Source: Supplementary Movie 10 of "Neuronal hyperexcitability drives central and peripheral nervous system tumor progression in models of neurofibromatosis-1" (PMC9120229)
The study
The authors compare neurons from wild-type mice and from mice with different heterozygous Nf1 mutations, some linked to tumours and one not. They record activity of central neurons (retinal ganglion cells) and peripheral sensory neurons (dorsal root ganglion, DRG), and ask how it relates to tumour growth.

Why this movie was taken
It is the wild-type, untreated DRG recording, the reference for matching movies of Nf1-mutant DRG cultures. Cells were taken from postnatal day 4-10 mice, grown for 10 days on poly-D-lysine and laminin, and loaded with the calcium dye Fluo-8/AM (greyscale, brighter when calcium rises). Single panel, wide-field imaging with a x10 dry objective and 488 nm laser. The methods give acquisition at 15 Hz, 2048 x 2048 pixels, 1 x 1 mm; this file is 300 x 300 pixels with 300 frames, so its frame interval, field size and playback speed are uncertain. No clock or scale bar is visible. Individual cell types are not labelled.

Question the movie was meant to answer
How much spontaneous calcium activity do wild-type DRG cultures show, and in which cells?

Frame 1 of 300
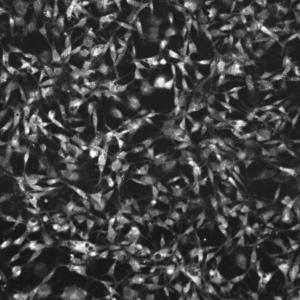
This is a mixed sensory-ganglion culture, and most of its cells are probably not neurons. Slender spindle-shaped or triangular cells with tapered ends dominate the field and align into streams, as Schwann cells and some fibroblasts do on laminin. The fewer large, rounded, often hazy bodies, some beside the cell-free gaps, are probably DRG neuron somata sitting above the focal plane, though nothing here labels them. Thin strands between cells could be neurites or glial processes.

Fluo-8/AM enters every cell type, so activity has to be assigned by shape and kinetics. In DRG neurons, action potentials open voltage-gated calcium channels, giving a fast rise and slower decay in the soma; glia more often release calcium from internal stores, giving slower transients. Most sensory neurons are quiet without a stimulus, so wild-type cells should show how much they fire on their own with normal neurofibromin, a Ras-inhibiting protein that also influences neuronal excitability.

At this moment the culture is dense, well loaded and apparently intact. A few cells are much brighter than their neighbours, including a rounded cell at the edge of a gap, but one frame cannot separate high calcium from heavy dye loading, cell thickness or poor health. Only changes over time will reveal activity.

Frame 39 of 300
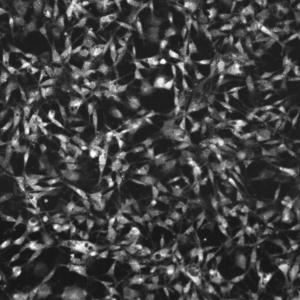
Spontaneous calcium activity is sparse over this stretch, and both clear events are in branched cells that are probably not neurons. The first is in a broad, pale cell just below and right of the central gap: its signal begins to rise within the first few frames, peaks near frame 13 at about twice its starting level, and has fallen by more than half by frame 39. The rise fills a body and several spreading processes, the outline of a flat fibroblast or glial cell.

The second is in a small cell in a crowded stream right of centre. Its signal starts at the end of one long thin process near frame 16, reaches the body by about frame 21 and the far side by frame 24, then fades slowly. Such a sweep along one multipolar cell suits regenerative calcium release from internal stores, each release site triggering the next, although a neurite meeting a neighbouring body could look similar. Surrounding cells do not follow, so neither signal spreads through the culture.

Most large, rounded probable neurons show no fast transients, and the bright rounded cell at the gap edge does not fire visibly. One hazy oval body, alone in the lower-right gap, brightens slowly from about frame 25.

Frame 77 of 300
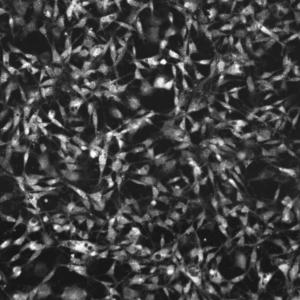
Two neighbouring regions become active in turn, and neither event spreads through the culture. First, a diffuse cell lying behind the stream of elongated cells below and left of the central gap raises its calcium gradually from about frame 45, peaks near frame 66 and is falling by frame 77. Its signal fills a body with thin processes, so it is more probably a glial cell or fibroblast than a neuron, and the slow, nearly symmetrical rise and fall is unlike the abrupt entry expected from a single spike.

Then a hazy, compact cell far to the left of the bright rounded cell in the left-centre cluster brightens. It is still faint at frame 64, clearly brighter by frames 72-74, and still climbing at frame 77. It is a possible DRG soma above the focal plane; a spike train could build calcium this way, but store release or a satellite glial cell could too.

The isolated oval body in the lower-right gap also crests near frame 55 after its slow rise, so at least one rounded probable neuron does not hold a flat baseline. The earlier transient in the crowded stream has lost only about half of its rise, a slow recovery that favours store release over one brief burst.

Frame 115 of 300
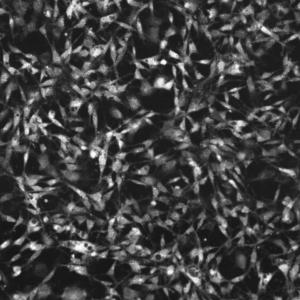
Two touching hazy cells in the left-centre cluster now peak one after the other. The first, already brightening, crests near frame 88 at several times its resting signal above background. Just as it peaks, the cell pressed against it begins its own, much sharper transient: it rises within about five frames, peaks near frame 94, has lost half of that by frame 104 and is almost back by frame 115, while the first cell is still well above rest.

The second cell's fast rise and quick recovery make it the most spike-like event so far, as when a short burst lets calcium in through voltage-gated channels and pumps and mitochondria then clear it. Its blurred, elongated outline leaves a glial cell possible. The order and contact suggest that the first cell may have excited the second, for example by ATP or gap junctions, but one pairing could be coincidence. The cell on the other side stays flat, so any signal stops there and a focus shift is unlikely.

The diffuse cell behind the stream returns to rest over this stretch. A cell cut by the upper edge of the field brightens slowly to about frame 105. Most other cells stay near baseline.

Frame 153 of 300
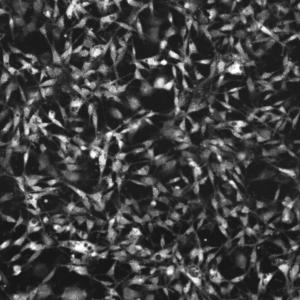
A site away from the left-centre cluster now becomes active: a broad, angular, in-focus cell in a clump of flat cells toward the upper right raises its calcium in a single quick step. It is at its starting level until about frame 131, half risen by frames 134-135, and at its peak by frames 138-140. The rise fills the whole cell, including its tapered side. The tapered side then fades, losing roughly 70% of its rise by frame 153, while the broad body stays bright.

The tapered edge is also starting to draw in toward the body. Calcium activates myosin light-chain kinase and so actomyosin, and in cultured myofibroblasts contraction cycles follow calcium oscillations (PMC3653915), so a contracting fibroblast-like or glial cell is a good reading, though cause and effect cannot be separated here. As the cell gathers itself it may also thicken, so its lasting brightness need not all be calcium; a single-wavelength dye cannot tell these apart.

The rounded cell beside it barely changes, so calcium is not visibly spreading between neighbours. In the left-centre cluster the first active cell is still recovering slowly. No other probable neuron shows a clear new rise.

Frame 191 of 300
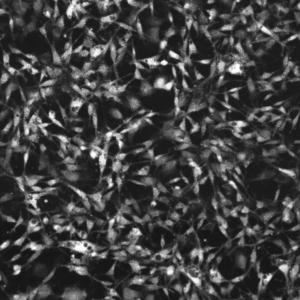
The culture is close to quiet over this stretch, with recoveries and slow drifts but no abrupt new transient. The first active cell in the left-centre cluster completes its long return to rest by about frame 191, whereas its sharply firing neighbour has been at baseline throughout. If those rises were neuronal firing, it has not visibly recurred in either cell; very brief or single-spike signals could still be missed in out-of-focus somata. Two earlier active cells begin to creep upward again: the diffuse cell behind the stream below the central gap and the oval body in the lower-right gap.

The broad, angular cell toward the upper right keeps its bright body, but its tapered side dims to its old level and pulls in, leaving a more compact cell. Contraction after the calcium rise would explain this. The bright body may therefore report sustained calcium, a thicker cell, or both. A small dark spot is visible inside it by frame 191, perhaps a vacuole, so stress cannot be excluded. The adjacent rounded cell still does not join in, giving no sign of spread to its neighbour.

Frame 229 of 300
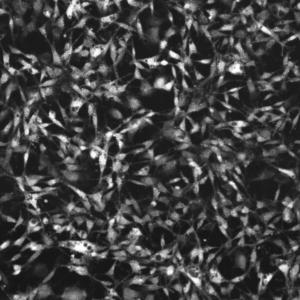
The culture becomes active again at two sites. The diffuse, branched cell behind the stream below and left of the central gap raises its calcium a second time, gradually, and peaks near frames 220-225, about 155 frames after its first peak and at slightly lower height. A repeat in the same cell with the same slow shape points to an intrinsic calcium oscillation, with stores releasing and refilling, more than to chance neuronal input. Separately, a hazy cell at the upper edge of the field, beside a small bright one, rises abruptly between about frames 207 and 215 and is only slightly past its peak at frame 229. Its quick rise would fit a burst of spikes, but slow recovery and its blurred, cut-off outline leave its type open.

The oval body in the lower-right gap also crests again near frame 217, more weakly than before. The left-centre pair stays at rest, so spontaneous activity remains low but includes repeats.

The angular cell toward the upper right continues to draw in its tapered side. Its total signal has now lost about a third of its rise although its compact body still looks bright, so calcium is probably recovering while the cell stays contracted. The rounded neighbour still does not respond.

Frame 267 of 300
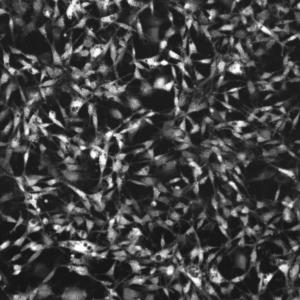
Calcium mainly recovers over this stretch. The diffuse, branched cell behind the stream below and left of the central gap falls from its second peak to slightly below its old resting level by frame 267, which makes the stream look dimmer there. This is clearance after a transient whose rise was visible, so the cell has now completed two slow cycles. The hazy cell at the upper edge also declines, but slowly, having lost only part of its rise.

New activity is minor. A faint elongated cell below the centre finishes a gentle rise near frame 235 and returns to its earlier level. The bright rounded cell at the edge of the central gap brightens by about a tenth around frame 256 and drops back within some ten frames, a small, brief event that could be a spike-driven signal in a neuron but is too weak to assign. The left-centre pair stays at rest, and no rhythm is shared across the field.

The angular cell toward the upper right stays compact while its signal keeps falling, having lost rather more than half of its rise. Its remaining brightness is a slow tail in a contracted cell, still confined to it, and should not be counted as repeated neuronal firing.

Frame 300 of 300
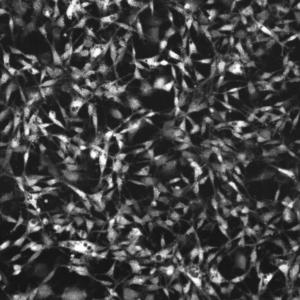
The culture ends nearly quiet. No cell fires an abrupt transient in this last stretch; a hazy elongated cell cut by the left edge keeps brightening slowly to the final frame, which could be calcium or simply the cell moving further into view. The left-centre pair and the diffuse cell behind the stream stay near rest. The angular cell toward the upper right remains compact, having lost about two thirds of its total rise, and its rounded neighbour never joined it.

Across the recording I count eight clear rises in seven cells, plus a few slow, weaker ones. Five of the eight are in branched or flat, angular cells, one of which was active twice; these are probably glia or fibroblasts. The other three are in hazy, compact cells that could be DRG somata. Wild-type activity is therefore sparse and mostly independent, apart from two touching cells that fired in sequence. In living ganglia of uninjured mice, too, satellite glial signals were not time-locked to neuronal firing (PMC11024818). Without a depolarising stimulus or a neuronal marker, quiet neurons cannot be distinguished from unresponsive cells or from spikes too small to detect here.

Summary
This wild-type culture combines a dense layer of spindle-shaped, probably Schwann-like or fibroblast cells with fewer large, rounded, hazy bodies, probably DRG neuron somata above the focal plane. Fluo-8 reports calcium in all of them. In neurons, spikes admit calcium through voltage-gated channels; in glia, internal stores usually release it. Pumps and mitochondria then restore baseline.

Eight clear rises occurred in seven cells. A broad, branched cell below and right of the central gap peaked near frame 13. A small multipolar cell right of centre brightened from one process into its body over frames 16-24 and faded slowly. A diffuse, branched cell behind the stream below the gap peaked near frames 66 and 220-225. Two touching hazy cells in the left-centre cluster peaked in sequence, near frames 88 and 94. A flat, angular cell toward the upper right rose over frames 131-138, then drew in its tapered side. A hazy cell at the upper edge rose over frames 207-215. Slower, weaker changes included two crests in an oval body in the lower-right gap. No wave crossed the culture.

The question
The movie answers this partly. Spontaneous activity is sparse: eight clear rises among hundreds of cells, without field-wide synchrony. Five rises are in branched or angular, probably non-neuronal cells; three are in hazy, compact cells that might be neurons, the sharpest being the one at frame 94. Frames 1, 77, 115 and 153 show part of the left-centre sequence; frames 115, 153, 229 and 300 show the angular cell brighten and compact. Most probable neurons stay near baseline, consistent with low resting excitability. Which cells are active remains unproven without a marker, a depolarising stimulus or a known frame interval, and single spikes may be missed. By the same criterion, the paper's matching Nf1+/neo recording contains about twice as many rises, with several cells repeating; one sparser culture cannot establish a genotype effect.

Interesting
First, the signal in the multipolar cell right of centre travels through the cell, from process to body to the far side, in about eight frames. If the field is 1 mm and the rate 15 Hz, that is nearly 0.2 mm per second, faster than store-release waves usually travel; so the frame interval is probably longer, which also fits the shape changes seen during the file. The order is clear, its speed uncertain; original timestamps and store-depleting drugs would test it.

Second, the angular cell contracts after its calcium rise and stays compact while about two thirds of its extra signal is lost by frame 300. Calcium-activated actomyosin could do this, as in myofibroblasts (PMC3653915); stress is another possibility. The sequence is clear, the mechanism a guess; a myosin inhibitor, a ratiometric dye and a viability dye would separate these.

Third, one of the two touching left-centre cells begins its transient just as the other peaks, which hints at local signalling by ATP or gap junctions. One pairing could be coincidence; blockers and repeated recordings would test it. Dark round inclusions, notably in the large elongated cell toward the lower left, are present from frame 1, so they are not produced by the recording, although some cells look more granular later.

